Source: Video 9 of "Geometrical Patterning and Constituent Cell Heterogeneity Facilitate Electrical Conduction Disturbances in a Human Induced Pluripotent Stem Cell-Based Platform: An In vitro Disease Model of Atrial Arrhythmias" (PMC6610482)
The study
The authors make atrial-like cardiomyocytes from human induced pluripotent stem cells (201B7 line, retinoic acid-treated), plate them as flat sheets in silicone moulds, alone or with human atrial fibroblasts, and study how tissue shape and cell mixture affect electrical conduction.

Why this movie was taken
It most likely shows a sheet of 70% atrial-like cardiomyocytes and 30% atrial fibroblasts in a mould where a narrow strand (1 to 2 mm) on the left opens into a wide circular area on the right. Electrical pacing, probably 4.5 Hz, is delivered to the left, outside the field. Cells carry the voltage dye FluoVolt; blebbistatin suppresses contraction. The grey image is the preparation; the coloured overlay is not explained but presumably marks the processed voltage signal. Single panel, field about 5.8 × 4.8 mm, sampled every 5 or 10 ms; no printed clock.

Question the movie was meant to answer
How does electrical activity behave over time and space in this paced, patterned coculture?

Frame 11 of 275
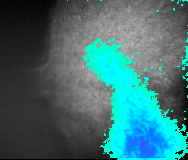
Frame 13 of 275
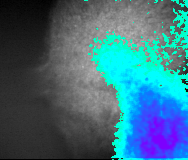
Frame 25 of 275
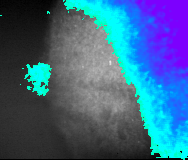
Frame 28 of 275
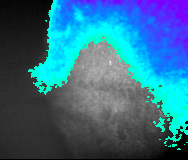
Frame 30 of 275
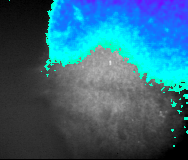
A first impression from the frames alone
Hidden long-short-long alternation: every second chamber wave ends earlier, giving an apparent eight-beat cycle inside the 4:1 lock. Seen: waves 1 and 3 match each other, and wave 2 differs. Frames 41 and 86 are both 31 frames after wave onset; at 41 the upper chamber still holds a patch, while at 86 it is blank. Wave 3 still holds a patch at 131 (onset +33). At frame 78 (onset +23) the upper signal is weaker than at frame 34 (onset +24) or 121 (onset +23). At frames 38 and 127 the mouth impulse joins surviving wall activity, but at 82 it finds those cells silent. The strand impulse before each wave differs as well: six frames after arrival it is gone at frame 53 but lies well inside the chamber at 97; frame 8, five frames after arrival, resembles 97. The notes' wave intervals (45, 43, 45, 44 frames) lean the same way. Inference: duration alternans with a restitution loop. A long wave leaves a short rest (silent about frame 45, next impulse 47), so the impulse fails; a short wave leaves a longer rest (silent by 86, next impulse 91), so it penetrates and the next wave is long. This could also set up the later rhythm break. Only three waves are compared here, so chance variation is possible.

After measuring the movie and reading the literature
Every second chamber wave ends earlier, five waves
In a sheet of lab-grown human atrial heart cells and fibroblasts paced through a narrow strand, one slow wave crosses the wide chamber for every four paced beats, and for five waves in a row its upper part is marked as active for alternately longer and shorter times; the paper already reports alternans in this recording.

Two things speak against the first reader's account. The movie's grey picture is frozen, so raw fluorescence cannot be measured. And the proposed loop fails: in the four later cycles, rest before the next strand impulse was 2.7, 7.5, 2.7 and 8.8 frames, but impulse area was 1281, 1942, 1608 and 1537 pixels, so the longest rest did not bring the deepest impulse. Short wave 4 followed an impulse as large as long wave 5's.

The alternation itself holds. In 5 of 5 waves before the rhythm breaks, upper-chamber marked duration is 16.2, 12.0, 17.0, 11.0 and 18.9 frames. The last two waves were the reader's own prediction. In the upper top, peaks are nearly equal while widths alternate at three colour levels, and 88% of 3,150 upper pixels follow the order, none the reverse. It is regional: the lower right hardly changes and the mid right does not alternate cleanly. In upper mid the peak varies too. Five waves from one preparation could fall in this order by chance one time in ten.

Duration follows preceding rest in the upper top, but alternation at a fixed period builds in that relation; the right side shows negative slopes and wave 7 lies off the steep line. Long and short waves separate 4.0-8.5 frames after upper onset, before the next impulse reaches the mouth at 10.0-11.3, narrowly so for waves 1 and 2. So fusion may add a late shoulder but is unlikely to be the sole cause. I put alternans at 0.85 and restitution alone at 0.25; cause is untested.

Two-beat alternation appears in 3 of 4 other movies: Movie 8, 15 of 15 waves; Movie 5, 12 of 12; Movie 7, 9 of 9, without isthmus or fibroblasts. Movie 6 is irregular. None shows the 4:1 form, and in Movies 8 and 5 the block rhythm may impose the alternation.

The source paper states that alternans in amplitude and duration was observed in Figure 7B and gives the long-beat, short-rest explanation. Its blue trace fits waves 2, 3 and 4 of this movie. By eye its half-height widths are almost equal, so there amplitude alternates and the display exaggerates duration. Two supplementary images rendered black.

The nearest other paper opened, PMC4829862, shows regional alternans islands in rat fibroblast cocultures. What is left is local: the upper-chamber placement and the 4:1 setting, in one recording.

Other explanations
1) Display threshold or baseline shift. At the blue ROI largely right: Fig 7B half-height widths by eye are about 14.5, 15, 14.5 frames and the smaller waves have longer low tails, so amplitude alternates there and marked duration follows. In the upper top it is opposed by equal peaks with different widths, but sub-threshold tails there cannot be seen and upper mid peaks differ. As full explanation 0.12.
2) Fusion with the next strand impulse. For: an upper-left shoulder in waves 1, 3 and 5 when that impulse arrives. Against as sole cause: in 6 of 6 long-short pairs levels separate by more than 0.03 and stay apart from 4.0-8.5 frames after upper onset, while the impulse reaches the mouth at 10.0-11.3; impulse timing after upper-left onset does not sort long from short (9.7, 9.1, 9.7, 9.7, 9.9). The 1-2 pair has a margin of only 1.5-2.7 frames, and any smoothing in time would shrink it. Contributor 0.5; sole cause 0.1.
3) Different excitation route: the centre edge lights more at the onset of long waves (0.238, 0.058, 0.194, 0.071, 0.167), 5 of 5 in order. Cause or effect untested. Main driver 0.3.
4) Chance: 0.1 for this run; Movie 8 is another rhythm and cannot remove it.
5) Autonomous lower-right focus: the 4-beat lock to frame 213.8 argues for coupling, but wave 2 has no visible link to the strand. Unresolved.

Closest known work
PMC6610482 (opened): the same recording; alternans in amplitude and duration stated and partly plotted, same mechanism proposed. Left over: upper-chamber localisation and the 4:1 ratio. PMC4829862 (opened at passages): regional islands of APD alternans in myofibroblast-containing rat ventricular monolayers; same kind (regional alternans in coculture), but another species, no isthmus, and adjacent islands of opposite phase, of which I saw none (0% reverse pixels in the upper region). PMC4935945 (opened at passages): simulation linking global restitution to block and 1:2 Wenckebach patterns; not 4:1, not iPSC tissue. PMC7780813: listing only. de Diego 2008: cited by the source, not opened.

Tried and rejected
Rest-to-penetration loop: failed. Penetrating impulse always before a long wave: failed, waves 4 and 5. Equal durations with only a threshold shift: opposed in the upper top, accepted for much of the blue ROI. Fusion as sole cause: opposed by timing in 6 of 6 pairs, narrowly in one. Alternation needing isthmus or fibroblasts: rejected, Movie 7 has neither and alternates. Repeated frames: 3 zero-difference transitions (176, 177, 242), all in blank periods. Fig 7B as waves 1-3: rejected by amplitude order; waves 2-4 fit.

